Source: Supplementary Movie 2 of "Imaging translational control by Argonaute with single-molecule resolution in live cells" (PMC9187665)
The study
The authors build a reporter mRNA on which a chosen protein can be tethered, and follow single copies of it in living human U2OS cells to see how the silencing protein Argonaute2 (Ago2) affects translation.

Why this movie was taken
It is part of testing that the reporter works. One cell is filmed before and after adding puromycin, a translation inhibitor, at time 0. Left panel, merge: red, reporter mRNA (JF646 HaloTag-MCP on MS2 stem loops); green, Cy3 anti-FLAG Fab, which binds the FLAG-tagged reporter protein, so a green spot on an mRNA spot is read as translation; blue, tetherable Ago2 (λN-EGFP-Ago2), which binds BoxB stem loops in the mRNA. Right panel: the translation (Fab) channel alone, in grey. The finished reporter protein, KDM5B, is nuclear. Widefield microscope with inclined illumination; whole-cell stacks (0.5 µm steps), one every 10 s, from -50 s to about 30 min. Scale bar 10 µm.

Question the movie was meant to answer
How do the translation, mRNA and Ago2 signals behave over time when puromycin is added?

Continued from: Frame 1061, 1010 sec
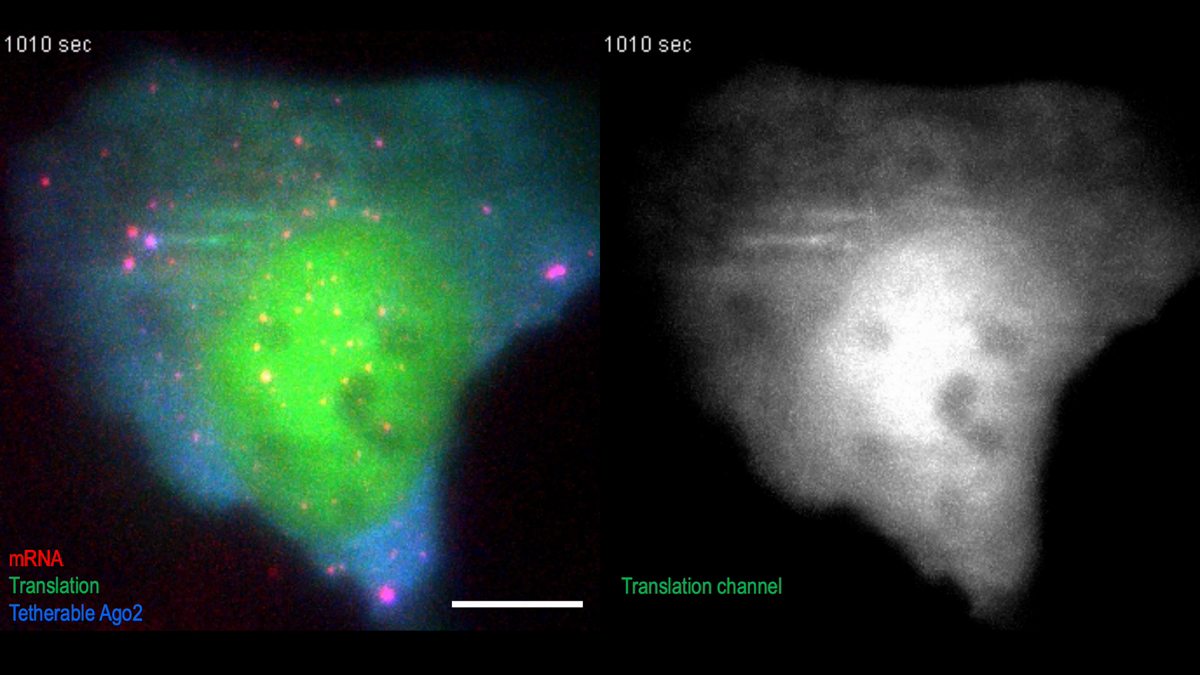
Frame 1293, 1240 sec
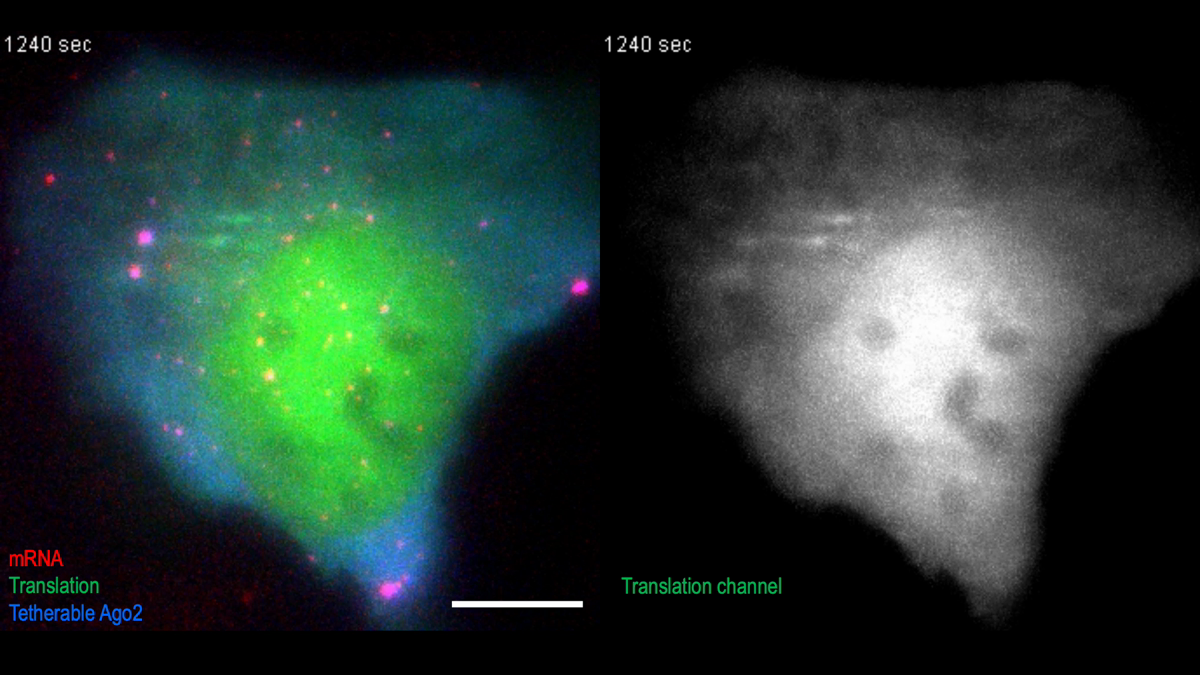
Translation remains blocked nearly 21 minutes into puromycin: cytoplasmic mRNAs are still moving, yet none regains a lasting Fab punctum. Their number has drifted down to about four-fifths of that before the drug, through slow decay, bleaching or focus. Fab still fills the nucleus, and the perinuclear streaks still lack matching mRNAs.

The mRNA–Ago2 bodies consolidate further. In the group with the Ago2-rich body, the upper mRNA particle touches that body from about 1120 s, still makes a two-lobed shape at 1200 s, and is one compact spot by 1240 s, while the third particle stays separate. The joined spot holds roughly 40% more mRNA signal than the Ago2-rich body did before, but only about a tenth more Ago2. This is the best fusion candidate here, though two touching particles below the resolution limit would look the same. In the opposite group, the doublet becomes more compact and moves about 2 µm outward to the cell margin. At the tip, a satellite comes to touch the main body. Near the lower side edge, a new pair draws together from about 1190 s, one of them Ago2-positive.

Merging thus adds mRNA to an Ago2-rich body more than it adds Ago2. Condensate-like adhesion could explain this, but is untested.

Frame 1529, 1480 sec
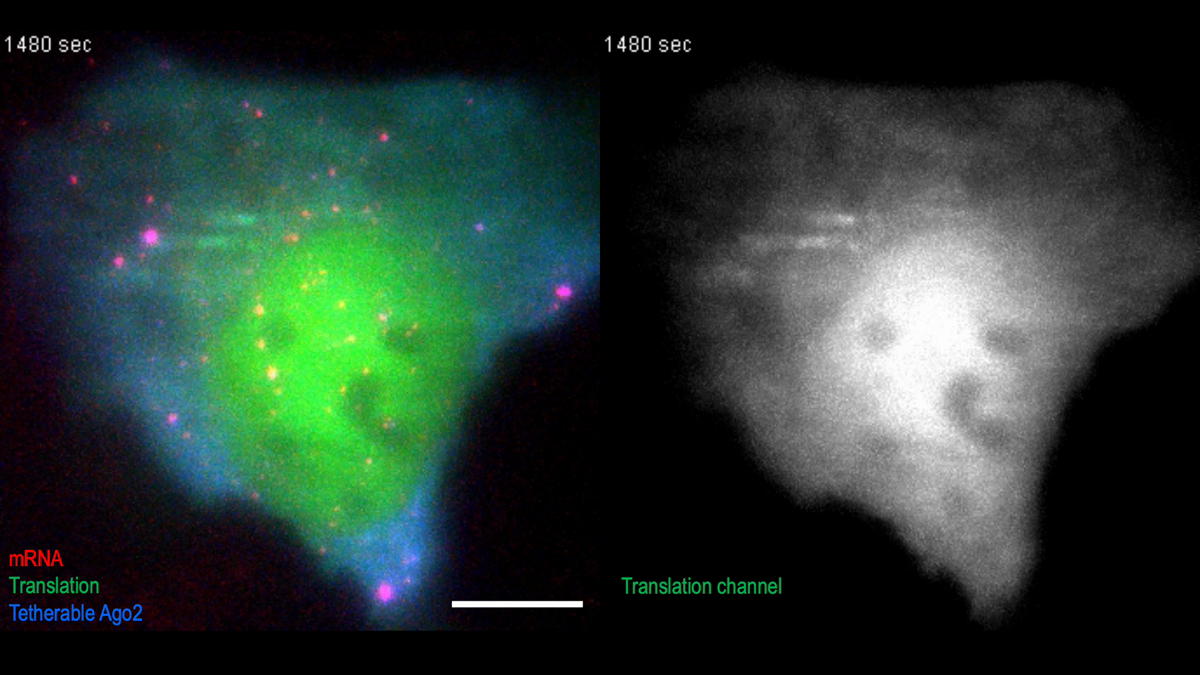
Puromycin still holds translation off at nearly 25 minutes: no cytoplasmic mRNA regains a lasting Fab punctum, and nuclear Fab and the perinuclear streaks barely change.

The mRNA–Ago2 bodies now separate into stable and transient contacts. The Ago2-rich body that took in its upper neighbour stays one compact spot, with its raised mRNA signal, for another four minutes, which favours fusion or firm adhesion, while its third partner drifts a little farther outward. Near the lower side edge, the Ago2-positive particle and its neighbour become one compact mRNA–Ago2 spot by about 1270 s and stay so, a second joining of this kind. The merged body at the opposite margin also holds together while travelling: it moves about 2 µm inward by 1360–1400 s, then partly back outward. Reversing as a unit suggests a cohesive mRNP, carried by edge or cytoplasmic movement. At the tip, the satellite that had touched the main body is apart by 1280 s, so that contact was not fusion, and the main body becomes rounder.

Several mRNAs over the nucleus keep nearly the same places, unlike the roaming cytoplasmic ones, so they may be nuclear transcripts or confined mRNPs. Ago2 still shows no general recruitment to untranslated mRNAs.

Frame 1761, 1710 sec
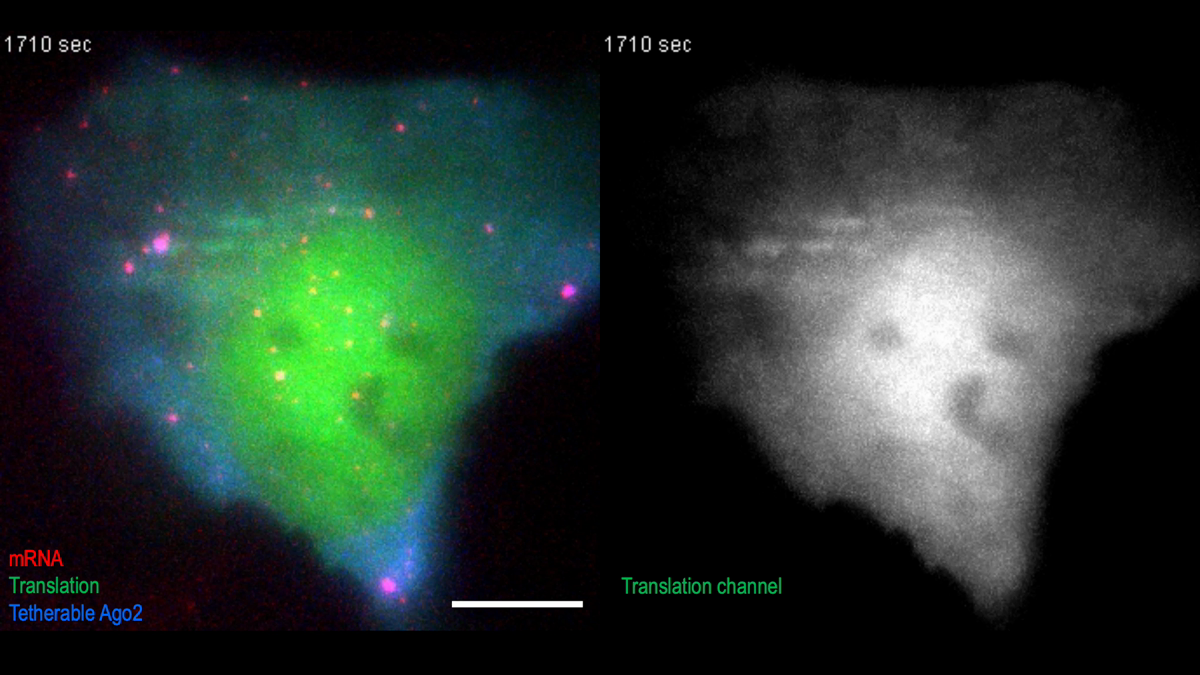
Puromycin still holds translation off at 28.5 minutes: no cytoplasmic mRNA regains a clear, lasting Fab punctum, yet single mRNAs keep roaming the upper cytoplasm. From about 1650 s, weak Fab lies under the mRNA just above the nucleus, but as a smear along the perinuclear streak rather than a round spot, so renewed translation there is possible but unconvincing. Nuclear Fab dims slightly and the streaks soften without dispersing, so bleaching or focus is likelier than a change in protein synthesis. About a third fewer cytoplasmic mRNAs are visible than before the drug, and fewer over the lower nucleus, which could be focus, bleaching or slow loss, while the brightest nuclear one barely moves.

The Ago2-rich body and its outer partner shift about 1 µm toward the nucleus together, probably carried by the surrounding cytoplasm. A small mRNA particle that had hovered between them joins the Ago2-rich body at about 1620–1640 s, making it look broader, then lies free between them again, so this contact lasted well under a minute. A separate small bulge appears at 1710 s. The earlier joined spot otherwise holds its mRNA signal, and the opposite merged body stays compact.

Across the movie, nascent-chain signal vanishes within tens of seconds, whereas many mRNAs and their Ago2-bearing bodies last nearly half an hour. This supports Fab puncta on mRNA as a translation readout, and suggests that maintaining Ago2 association does not require ongoing translation.

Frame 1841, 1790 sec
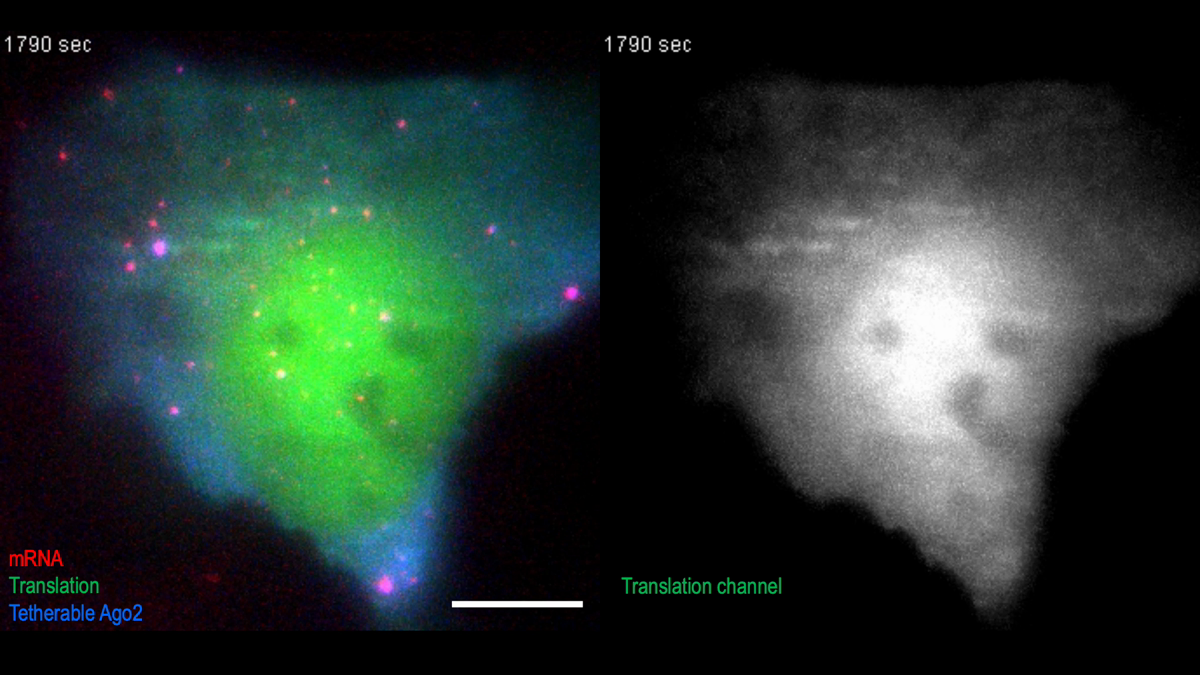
Puromycin still holds translation off at nearly 30 minutes: cytoplasmic mRNAs keep moving, but none regains a clear Fab punctum, the weak Fab smear under the mRNA above the nucleus aside. About two-fifths fewer cytoplasmic mRNAs are visible than before the drug. Nuclear Fab flickers from frame to frame, which is probably focus or illumination. Beneath this, its unsaturated part is a fifth to a third dimmer than before the drug, through bleaching or slow loss of KDM5B that is no longer being replaced. The perinuclear streaks persist.

The Ago2-rich body probably sheds a partner. Its bulge disappears and it becomes rounder, while a small mRNA particle becomes distinct just above it by about 1740–1760 s and lies about 2 µm away at 1790 s. Its mRNA signal falls by about a tenth while its Ago2 does not, as expected if an Ago2-poor particle left. This particle could instead be a passing mRNA, but the change favours reversible adhesion, at least for this partner. Meanwhile the small particle between the bodies touches the outer one at about 1750 s and parts again. The opposite and tip bodies stay compact and Ago2-rich.

Over the nucleus, the brightest spots, including one beside a nucleolus-like patch, still carry Ago2. Ago2 association thus outlasts nascent-chain loss, with no general recruitment to silent mRNAs.

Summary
Ribosomes translating the reporter mRNA carry FLAG-tagged nascent chains that bind Fab, so a translating mRNA gains a Fab spot. Finished KDM5B carries Fab into the nucleus. Tethered Ago2 docks on the BoxB loops of the same mRNAs. Before the drug, about one in five of some 55 visible cytoplasmic mRNAs carries a Fab spot, as expected of polysomes, and at least one of these also carries Ago2. After puromycin, Fab-positive mRNAs fall from about eleven to four at 10 s and almost none by 80 s, too fast for normal completion of KDM5B, so nascent chains are probably released early. The bright mRNA just above the nucleus outlasts its Fab spot and keeps its Ago2. No cytoplasmic mRNA regains a clear, lasting Fab spot through 1790 s. Nuclear Fab stays strong, as stable finished protein would, but its unsaturated part dims by a fifth to a third.

mRNA number is steady for about five minutes, then falls slowly to about three-fifths. Meanwhile mRNA–Ago2 bodies meet, part and gather. By about 1270 s, several side-edge particles have become a few compact, Ago2-rich bodies, still present at 1790 s.

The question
Translation puncta are lost within tens of seconds of puromycin and do not return (compare -50, 20, 40 and 1790 s). mRNA remains for nearly 30 minutes, with a slow late thinning that could be decay, bleaching or focus. Ago2 per mRNA stays level on average: it is neither lost nor generally recruited when translation stops. The larger mRNA–Ago2 bodies become fewer and more compact (540 and 1240 s).

The movie answers clearly that most cytoplasmic Fab puncta on mRNA report puromycin-sensitive translation. The all-channel dip in brightness at drug addition does not explain the loss, because mRNA spots stay as bright and the dip recovers while the puncta do not. It answers only partly for mRNA and Ago2, because there is one cell without a vehicle control and nuclear Fab hides overlying mRNAs.

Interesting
1. mRNA–Ago2 bodies gather into compact bodies, notably at one side margin (-50, 540, 1240 s) and at the lower side edge (1270 s). Messages freed of ribosomes may feed P-body-like condensates. Puromycin need not be the cause: another movie of this study reports Ago2-tethered mRNAs clustering over hours without it. Gathering is clear; fusion and a puromycin effect are uncertain. Test with P-body markers, super-resolution tracking, and vehicle or cycloheximide, which keeps ribosomes on mRNA.

2. Neighbouring mRNA bodies differ in Ago2. When the Ago2-rich body takes in a neighbour by 1240 s it gains about 40% in mRNA signal but only a tenth in Ago2, and it probably sheds an Ago2-poor particle by 1790 s. Ago2 may not exchange freely, or its copy number may set how strongly particles adhere. Confidence is moderate for the difference, low for the cause. Test with photobleaching recovery, calibrated Ago2-per-mRNA counts and BoxB-less mRNA.

3. Some Fab signal resists puromycin. A punctum beside the nucleus recurs in nearly the same place from -50 to about 950 s, mostly without an mRNA, so a Fab spot alone does not prove translation; an aggregate or vesicle is likely. The perinuclear streaks also persist, but they run parallel and appear faintly with Ago2, and similar bands edge the nucleus of another cell in this study, so inclined illumination may draw them. Test with organelle markers, Fab without reporter, and a rotated illumination direction.

